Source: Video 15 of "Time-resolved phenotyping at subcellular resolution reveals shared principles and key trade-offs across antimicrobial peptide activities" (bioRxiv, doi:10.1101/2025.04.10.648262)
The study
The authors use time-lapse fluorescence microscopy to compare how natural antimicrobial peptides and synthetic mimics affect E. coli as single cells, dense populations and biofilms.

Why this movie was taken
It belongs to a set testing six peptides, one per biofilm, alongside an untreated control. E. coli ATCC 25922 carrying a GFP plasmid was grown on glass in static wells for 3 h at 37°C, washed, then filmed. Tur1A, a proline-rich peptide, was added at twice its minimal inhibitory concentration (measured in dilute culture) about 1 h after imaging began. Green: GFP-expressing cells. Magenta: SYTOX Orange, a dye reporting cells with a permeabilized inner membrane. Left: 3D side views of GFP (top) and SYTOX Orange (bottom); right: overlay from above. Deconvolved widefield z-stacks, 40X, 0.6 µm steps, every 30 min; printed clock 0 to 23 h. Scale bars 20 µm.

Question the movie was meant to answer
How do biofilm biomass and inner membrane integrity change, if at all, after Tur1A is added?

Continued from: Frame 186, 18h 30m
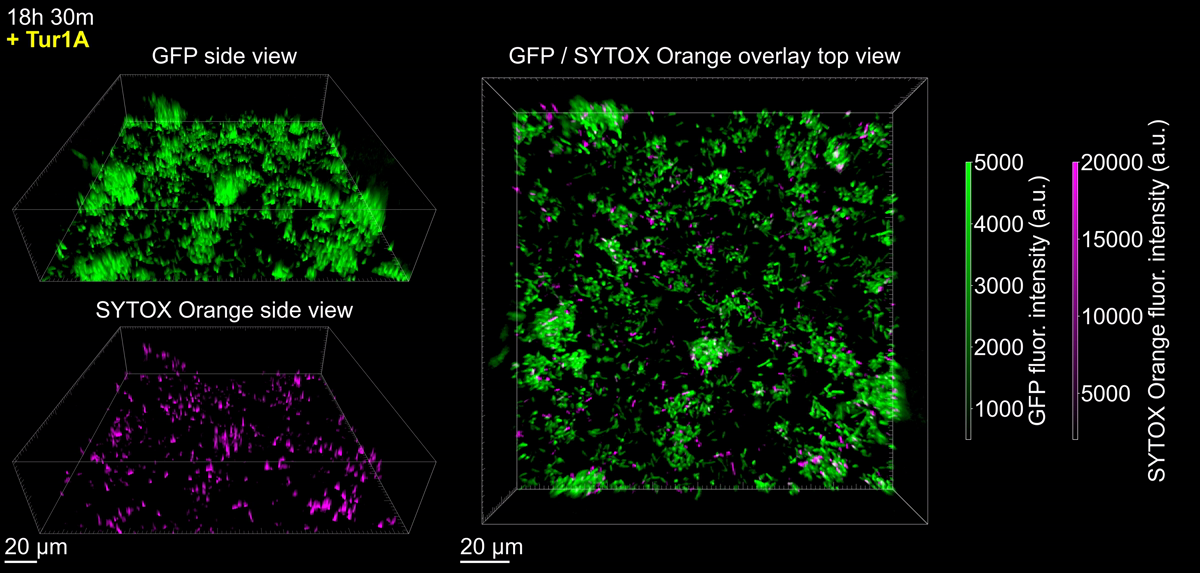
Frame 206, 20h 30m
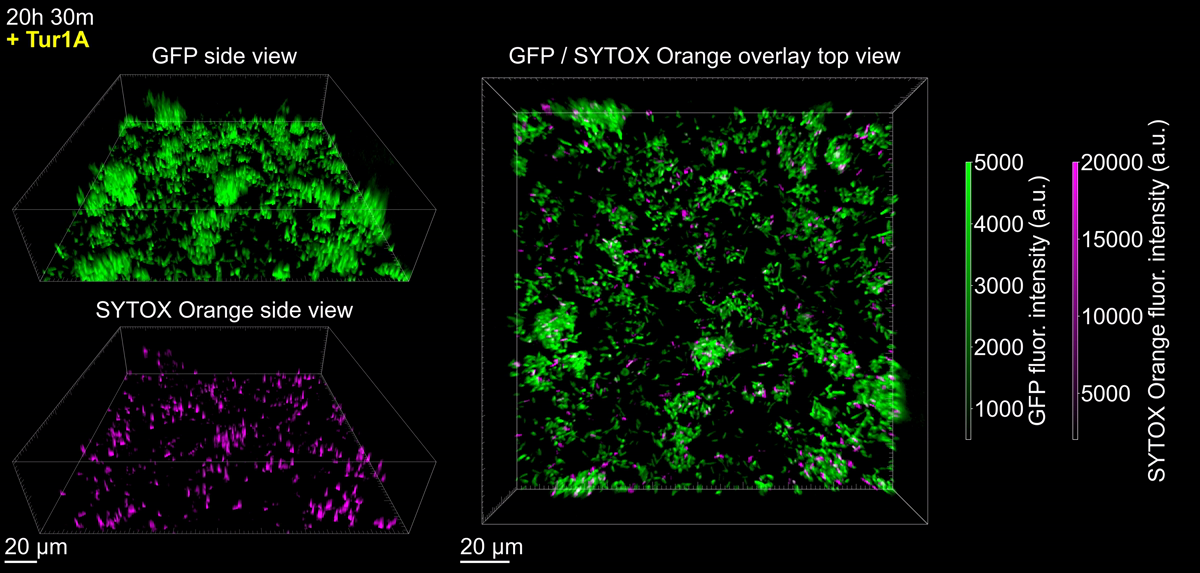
The biofilm is still arrested, but loose material can now be seen adding to it locally. A small, open group behind and to the left of the central microcolony becomes a denser, rounder GFP patch by 20h, just after a blurred GFP-bright body appears beside it at 19h30m, and the patch persists at 20h30m. Drifting cells probably settled onto or caught in the group. Regrowth is less likely, since the gain is abrupt and neighbouring colonies keep their outlines. Other GFP hazes toward the right come and go, so most loose material still passes.

Inner membrane failure continues its second, slow rise. Stained area grows by about a fifth in two hours, both in colonies and in the flat layer, and the central microcolony keeps its stained cells. New failures therefore now outpace the detachment and fading of stained cells, although staining carried in by loose material could add a little. Those high beside the back-left colony have become fewer, suggesting they were loosely held or have lost stainable nucleic acid. Most GFP-bright cells still exclude the dye some 19 hours after Tur1A appeared, so prolonged arrest has not led to general permeabilization, though survival remains untested.

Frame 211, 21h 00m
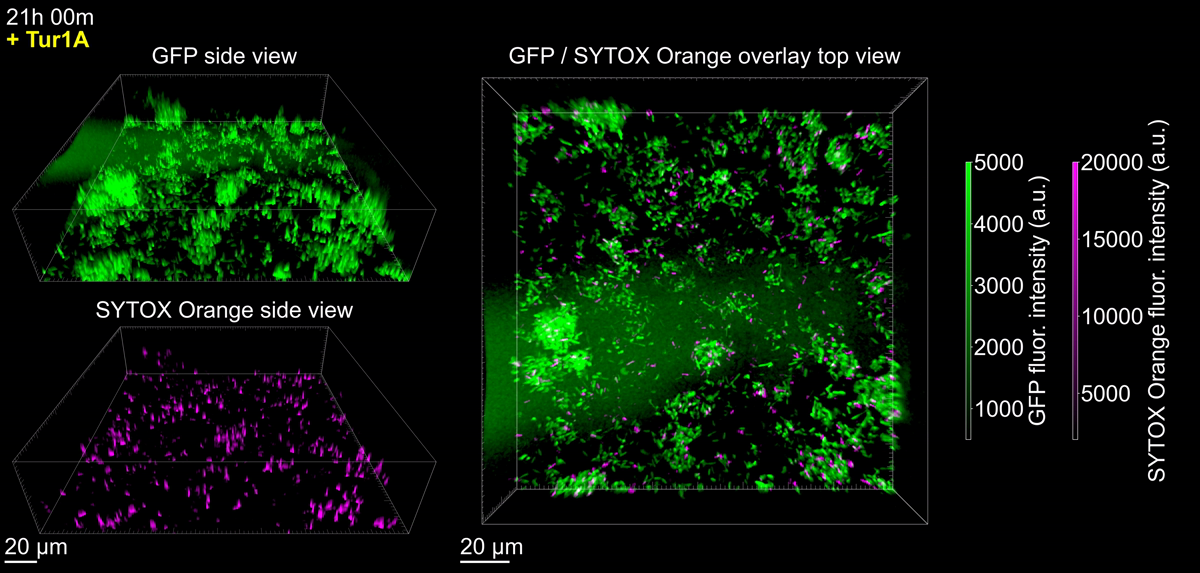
The biofilm is still arrested, and the broad GFP band now crossing its left and middle parts is not a burst of growth. The band is smooth and strongest beyond the left edge, where no cells are resolved, and it tapers toward the opposite side, so it is probably out-of-focus light from a large GFP-bright clump drifting above or beside the imaged area. Freshly leaked GFP is less likely, since it should disperse and the band brings no matching rise in SYTOX Orange-positive cells.

Beneath it, the left-edge colony and central microcolony keep their outlines; the former's extra brightness is probably added haze. Many dim rods between them look thinner or missing, as does the patch behind the central microcolony that I thought had gained settled cells. The haze and its deconvolution could hide them, so real loss cannot be judged yet. Outside the band, cells and membrane failure have barely changed.

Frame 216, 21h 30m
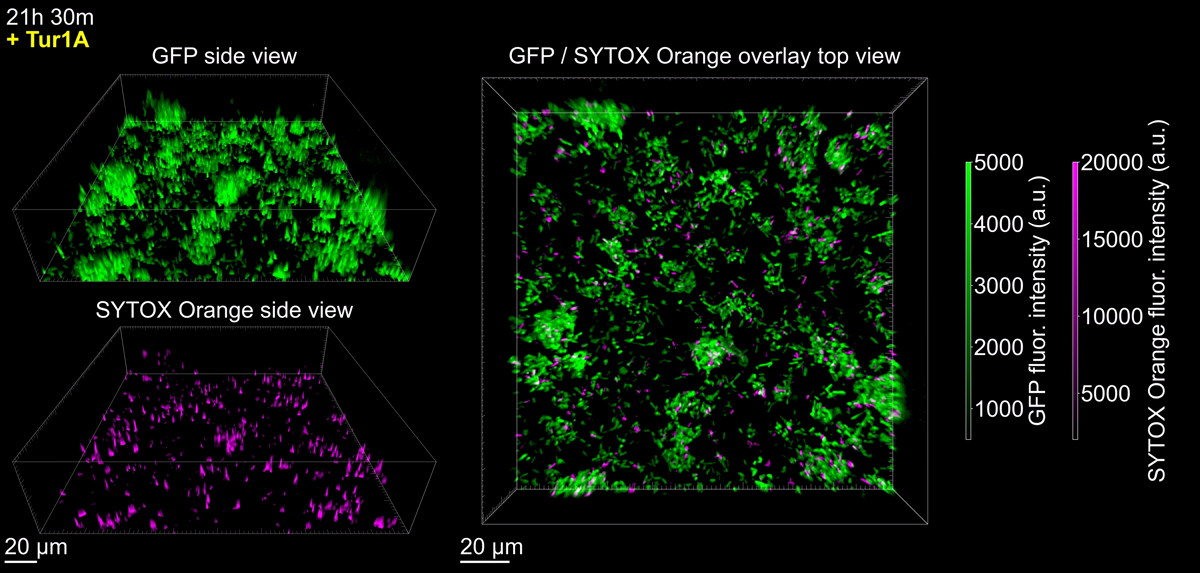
The biofilm is still arrested, and the passing of the GFP band shows that the community beneath it was largely intact. Many dim rods between the left-edge colony and the central microcolony are visible again in open, scattered arrangements. The patch behind the central microcolony is back too, so the thinning I noted at 21h was mostly cells hidden by haze, and the settled material there has probably stayed attached. Rods could not refill so wide an area in half an hour without visible growth elsewhere. The left-edge colony dims back without shrinking, so its extra brightness was not new GFP synthesis. All this fits a large clump drifting past.

A faint, blurred GFP-positive fringe now sits on the right side of the central microcolony, probably loosely caught material.

SYTOX Orange-positive cells change little overall, with a small group slightly more evident toward the back right. The clump therefore neither triggered membrane failure nor stripped away many cells, and most GFP-bright cells still exclude the dye.

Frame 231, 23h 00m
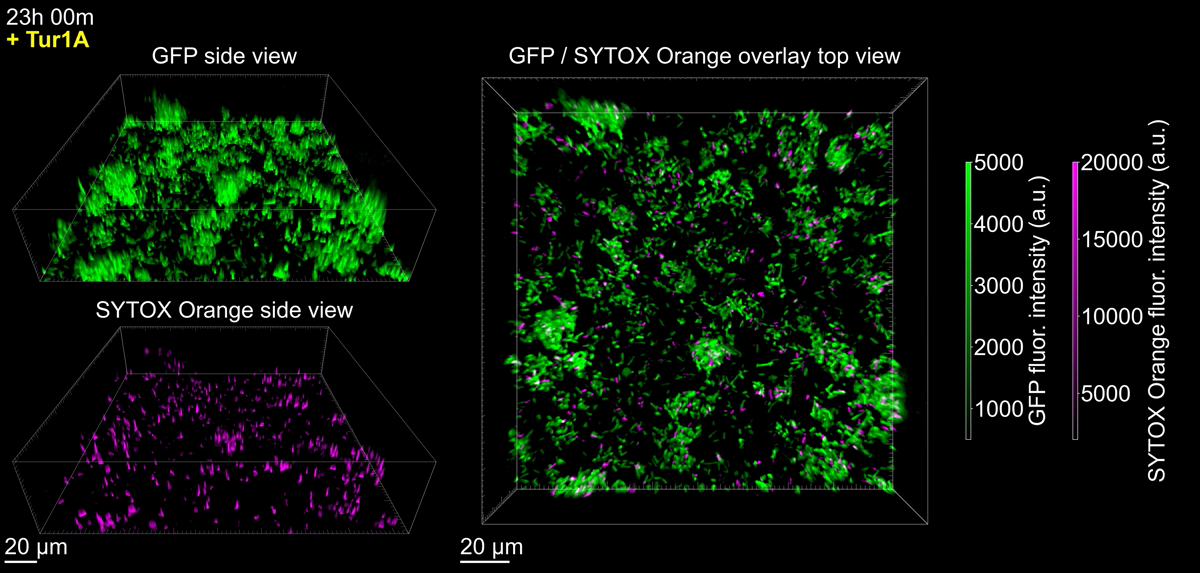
The biofilm ends the movie still arrested, about 22 hours after Tur1A appeared. The main colonies keep their outlines with no regrowth, as expected if translation remains blocked while adhesion and matrix made earlier hold the cells.

Loose material still changes locally. The blurred fringe on the central microcolony shifts around its right side and thins, so it was probably weakly tethered. A GFP-bright clump appears at the left edge, toward the front, by 22h30m and leaves a smaller, dimmer patch at 23h, suggesting that some of it caught there.

SYTOX Orange-positive cells rise by another 5 to 15%, now mainly in the flat layer, while colonies, including the central one, keep theirs. In number they are back near the level reached at 10h, though typically dimmer, so membranes are still failing rather than having settled. Across the movie, then, growth stops first, membranes fail over the following hours in a minority of cells, and staining dips to 16h before rising again; most biomass stays attached. This fits an intracellular primary action better than rapid lysis, but without a regrowth test, the sealed, GFP-bright cells could be alive, dormant or dead.

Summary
This young E. coli biofilm combines dense microcolonies with a loose, flat layer of rods. GFP coverage grows by about a quarter in the half hour before the 1h image, although the raised back-corner colony loses or folds back part of itself when Tur1A appears. Within the next half hour to hour, growth and rearrangement stop, and the main colonies then keep their outlines to 23h. In other work Tur1A binds the ribosome's exit tunnel, blocks protein synthesis and barely permeabilizes E. coli (PMC7582929), which would explain the arrest; stable GFP stays in sealed cells, and adhesion and matrix made earlier probably hold them in place.

Inner membrane failure follows a slower course. About a dozen or so cells take up SYTOX Orange at 1h and some 70 to 100 by 4h; the count climbs fairly steadily to 8h and peaks near 10h. It then falls until about 16h, as stained cells detach or lose stainable nucleic acid, and rises again, returning near its peak number by 23h though with dimmer cells. The flat layer thins somewhat, the brightest GFP fades, and drifting clumps pass or catch, but most GFP-bright cells remain attached and exclude the dye.

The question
After Tur1A is added, biomass stops increasing but is largely retained, while inner membrane integrity fails gradually in a minority of cells, with a first rise to 10h and a second after 16h. The movie shows this pattern clearly but explains it only partly. In the untreated control movie of the same set, GFP-positive cells and haze fill the imaged volume between about 4h and 9h and SYTOX Orange stays almost absent, so both the arrest and the dye uptake are tied to the treatment. Drifting clumps at 9h and 21h distort GFP, and lost or faded cells make dye counts underestimate cumulative failure. Neither GFP nor dye exclusion shows viability.

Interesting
Growth arrest and membrane failure are separated by hours. Arrest is complete by about 1h30m to 2h, whereas dye-positive cells are still few at 2h30m and remain a minority throughout. Cells may differ in peptide uptake, growth state or envelope reserves. I am confident of the order, unsure of the cause. Single-cell tracking with labelled Tur1A and a translation reporter could separate these; regrowth after washout would test whether sealed cells survive.

Staining shifts toward colonies late. From 16h colonies gain stained cells and exceed their own 10h stained area, while the flat layer, which gains later, stays below its. A stained spot in a colony is also more likely to be there half an hour later (about 95% against about 80%), so colonies probably retain their dead; they may delay failure too. I am fairly sure of the shift, less of the retention figure, since crowding raises chance overlap. Confocal tracking, labelled-peptide penetration and matrix mutants would help.

GFP-bright clumps drift past, and some material seems to catch, near the central microcolony by 20h and at the left edge by 23h, without then visibly growing. Attachment may therefore outlast growth arrest. I am fairly sure of the drifting, less of the capture. Faster imaging, differently labelled added cells and adhesin mutants could test it.

